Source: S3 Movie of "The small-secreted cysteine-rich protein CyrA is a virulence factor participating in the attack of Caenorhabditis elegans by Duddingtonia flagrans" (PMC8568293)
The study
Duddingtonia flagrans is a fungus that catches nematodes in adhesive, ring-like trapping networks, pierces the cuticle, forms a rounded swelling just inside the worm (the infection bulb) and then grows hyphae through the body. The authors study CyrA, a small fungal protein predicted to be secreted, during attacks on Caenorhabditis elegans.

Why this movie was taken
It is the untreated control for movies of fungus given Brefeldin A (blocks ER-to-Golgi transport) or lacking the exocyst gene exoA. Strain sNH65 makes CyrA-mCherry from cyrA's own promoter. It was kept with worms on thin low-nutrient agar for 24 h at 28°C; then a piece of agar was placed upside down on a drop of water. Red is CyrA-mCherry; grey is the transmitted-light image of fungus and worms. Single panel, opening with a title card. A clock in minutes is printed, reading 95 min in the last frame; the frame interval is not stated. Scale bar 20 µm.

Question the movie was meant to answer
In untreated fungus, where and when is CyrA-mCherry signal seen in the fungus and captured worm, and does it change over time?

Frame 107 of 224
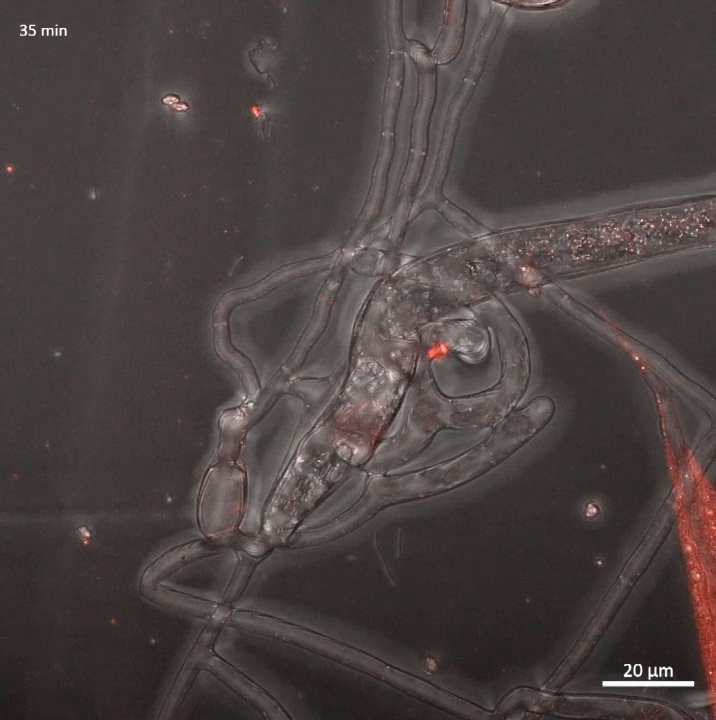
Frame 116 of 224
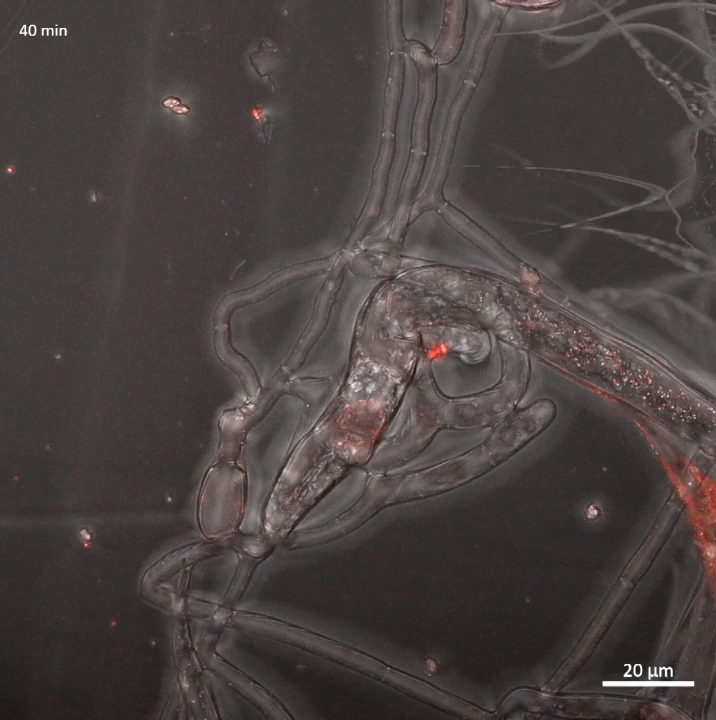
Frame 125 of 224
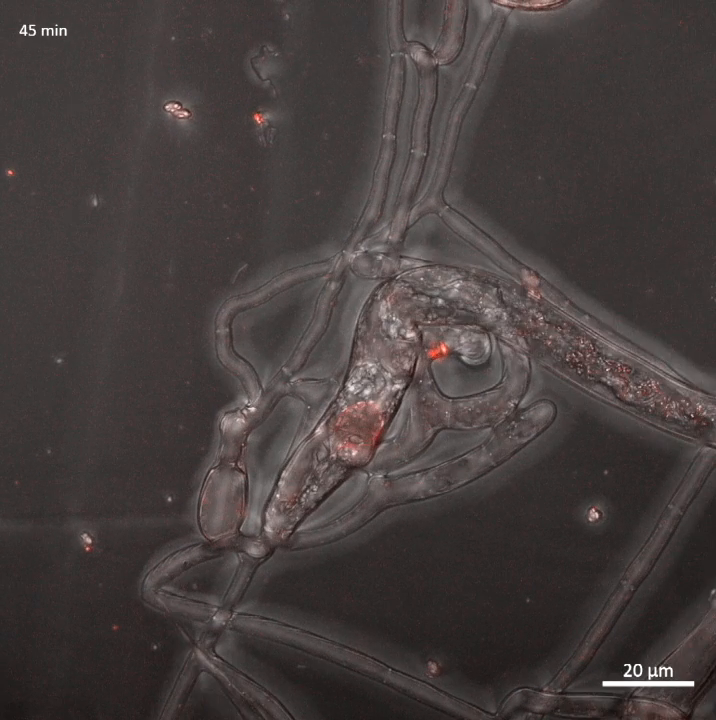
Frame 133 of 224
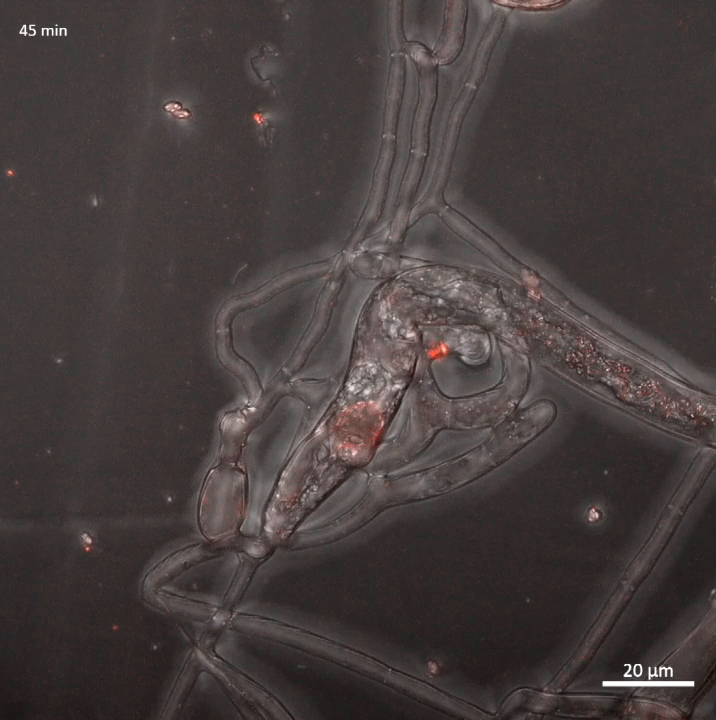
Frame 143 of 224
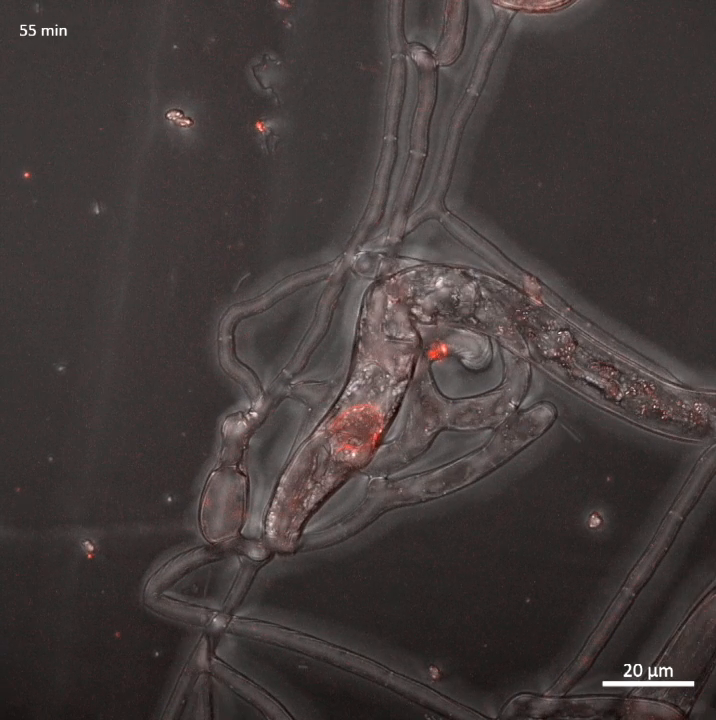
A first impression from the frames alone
CyrA-mCherry builds a rim-bright shell on the presumed infection bulb and keeps rising for about an hour without bulb growth. Seen: a diffuse rounded signal at 30-35 min gains a bright edge by 40 min. Rim and mottled interior then both brighten to 95 min while the body stays about 11 µm across. The interior does not empty as the rim rises, which argues against one preloaded store moving outward. Inference: synthesis or delivery continues after the bulb stops enlarging, so secretion is uncoupled from growth. Most secretion in filamentous fungi is tied to growing tips, so a non-growing, near-isotropic secreting surface would be unusual. The rim could be subcortical vesicles, wall, or a sealed space against host tissue.

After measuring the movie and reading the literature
Fungal bulb's CyrA rim brightens at constant size
In one of three bulbs measured, the rim of the fungal swelling inside a worm kept gaining the protein CyrA for about 30-35 minutes while the swelling stayed the same size in the image; the other two bulbs did not clearly do so.

When Duddingtonia pierces a worm it swells into a round infection bulb under the skin, and hyphae later grow out. The first reader saw CyrA-mCherry build a bright edge on this bulb and rise for about an hour without bulb growth, and inferred secretion uncoupled from growth.

What the claim needs and lacks comes first. No test of cause could be run: FRAP, z-stacks, and drugs added after the ring forms are absent. The repeat test in S1 did not clearly support it.

In S3 the core observation holds, for one bulb. A faint disc at 25-30 min becomes a clear ring by 40 min. Raw rim signal rises near-linearly from 35 to 75 min while agar, debris and a trap cell stay flat. Crest size is constant from 45 min. The worm around the bulb also reddens, so I subtracted local tissue: rim excess rises from 30 to 77-80 between 45 and 75-80 min, then is flat. Clipping, up to 19% of rim pixels, hides whether that plateau is real. The interior gives weak evidence, flat from 50 min over nose haze and near zero against the brightest surroundings. So the supported span is about 30-35 min, for the rim only.

In S1, 2 of 2 measured bulbs form rings, and raw rim signal rises to 139 min. But bulb 1 grows until about 79 min, and at stable size its rim excess is flat (51 to 52); bulb 2 goes 44, 50, 48, 43. A stricter measure gives 52 to 59 and 36 to 52. Nearby fungal strands and the other bulb contaminate the surround, so S1 is ambiguous. In the exoA mutant movie a bulb forms with no ring. The Brefeldin A movie shows no bulb.

The best reading, for this one bulb, is exocyst-dependent delivery that outlasts in-plane swelling. mCherry maturation is a real rival, since the GFP movie no longer argues firmly against it. A store in the trap, which the paper favours, is not excluded. Uncoupling from growth is not shown: strands leave a mature bulb in S1.

The source paper already shows the ring, its persistence, its exoA dependence, and calls the bulb a secretion hub. Isotropic bulb growth then multipolar outgrowth, effector-outlined hyphae in rice blast and non-tip exocytosis are known. What I did not find in print is the rim's time course against bulb size, seen in 1 of 3 bulbs: a small addition.

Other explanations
1. mCherry maturation of protein delivered earlier (25% as main cause in S3). For: mCherry matures over tens of minutes (established knowledge), the local rise lasts about 30-35 min, and the GFP movie S1 does not clearly show a local rise at fixed size. Against: the near-linear slope to 75 min and the lack of early slowing. Not tested.

2. Bulb enlarging out of plane, or focus change (15% as main cause). For: one plane, about 77 px of stage drift. Against: both in-plane axes constant, sharp crest at the same radius. Not tested.

3. A store already made in the trap moving in, rather than new synthesis (about 40%; compatible with the main reading). 'The interior does not empty' tests only a store inside the bulb, and is weakened because interior excess is small. The abutting trap cell has little signal and no loss (9 to 13-15 units), but a dim spread-out store would be missed. The source paper favours vesicles stored in traps and released on penetration.

4. Interior rise as out-of-focus shell plus worm haze (70%, interior only).

5. Display or gain drift (under 5% for the rim up to 75 min): controls flat. Autofluorescence of the dying worm may explain part of the diffuse reddening.

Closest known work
Nearest: PMC8568293 (source; opened). Same: ring-shaped CyrA, persistence, exoA dependence, bulb as secretion hub. Left as new: only the time course against bulb size, in one bulb.

PMC13679648 (A. oligospora; passages read). Same: bulbs expand isotropically to about 82 um2 by 55 min after capture, then switch to multipolar outgrowth; my S3 bulb (about 67 um2 at the crest, about 95 um2 outer) fits. Differs: polarity proteins, no effector.

PMC11237121 (NipA) and PMC12377627 (TrsA), passages read. Same: onset of CyrA-mCherry at the bulb is used as the penetration marker. Differs: later rise and size not scored in the passages read.

PMC5270211 (passages read). Same: the first bulbous rice-blast invasive cell is a specialised effector-secreting cell, and Bas4 outlines invasive hyphae. Differs: plant host. It cites Giraldo et al. 2013 (not opened).

PMC8248803 (passages read). Same: secreted GFP outlines invasive hyphae, then spills into the host cell. Differs: plant host; only a possible parallel to the worm reddening.

PMC12069525 (passages read). Same: exocytosis in non-tip Trichoderma cells, with Exo70 at the plasma membrane of second cells. Differs: vegetative hyphae. Non-tip secretion is thus not new.

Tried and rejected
Gain or display change before 75 min: rejected, controls flat. Repeated frames: one frame used per printed time. Interior filling as independent evidence: dropped after haze subtraction. Late S3 plateau as a real slow-down: unreadable because of clipping. My own first claim that S1 firmly repeats the rise at fixed size for about 90 min: withdrawn after haze and sector-wise size checks. Emptying of the abutting trap cell: not seen. Brefeldin A movie as a control: uninformative, no bulb. Ring fits before 30 min in S3 and before 42 min in S1 do not lock on and were not used. S1's third site was not measured.

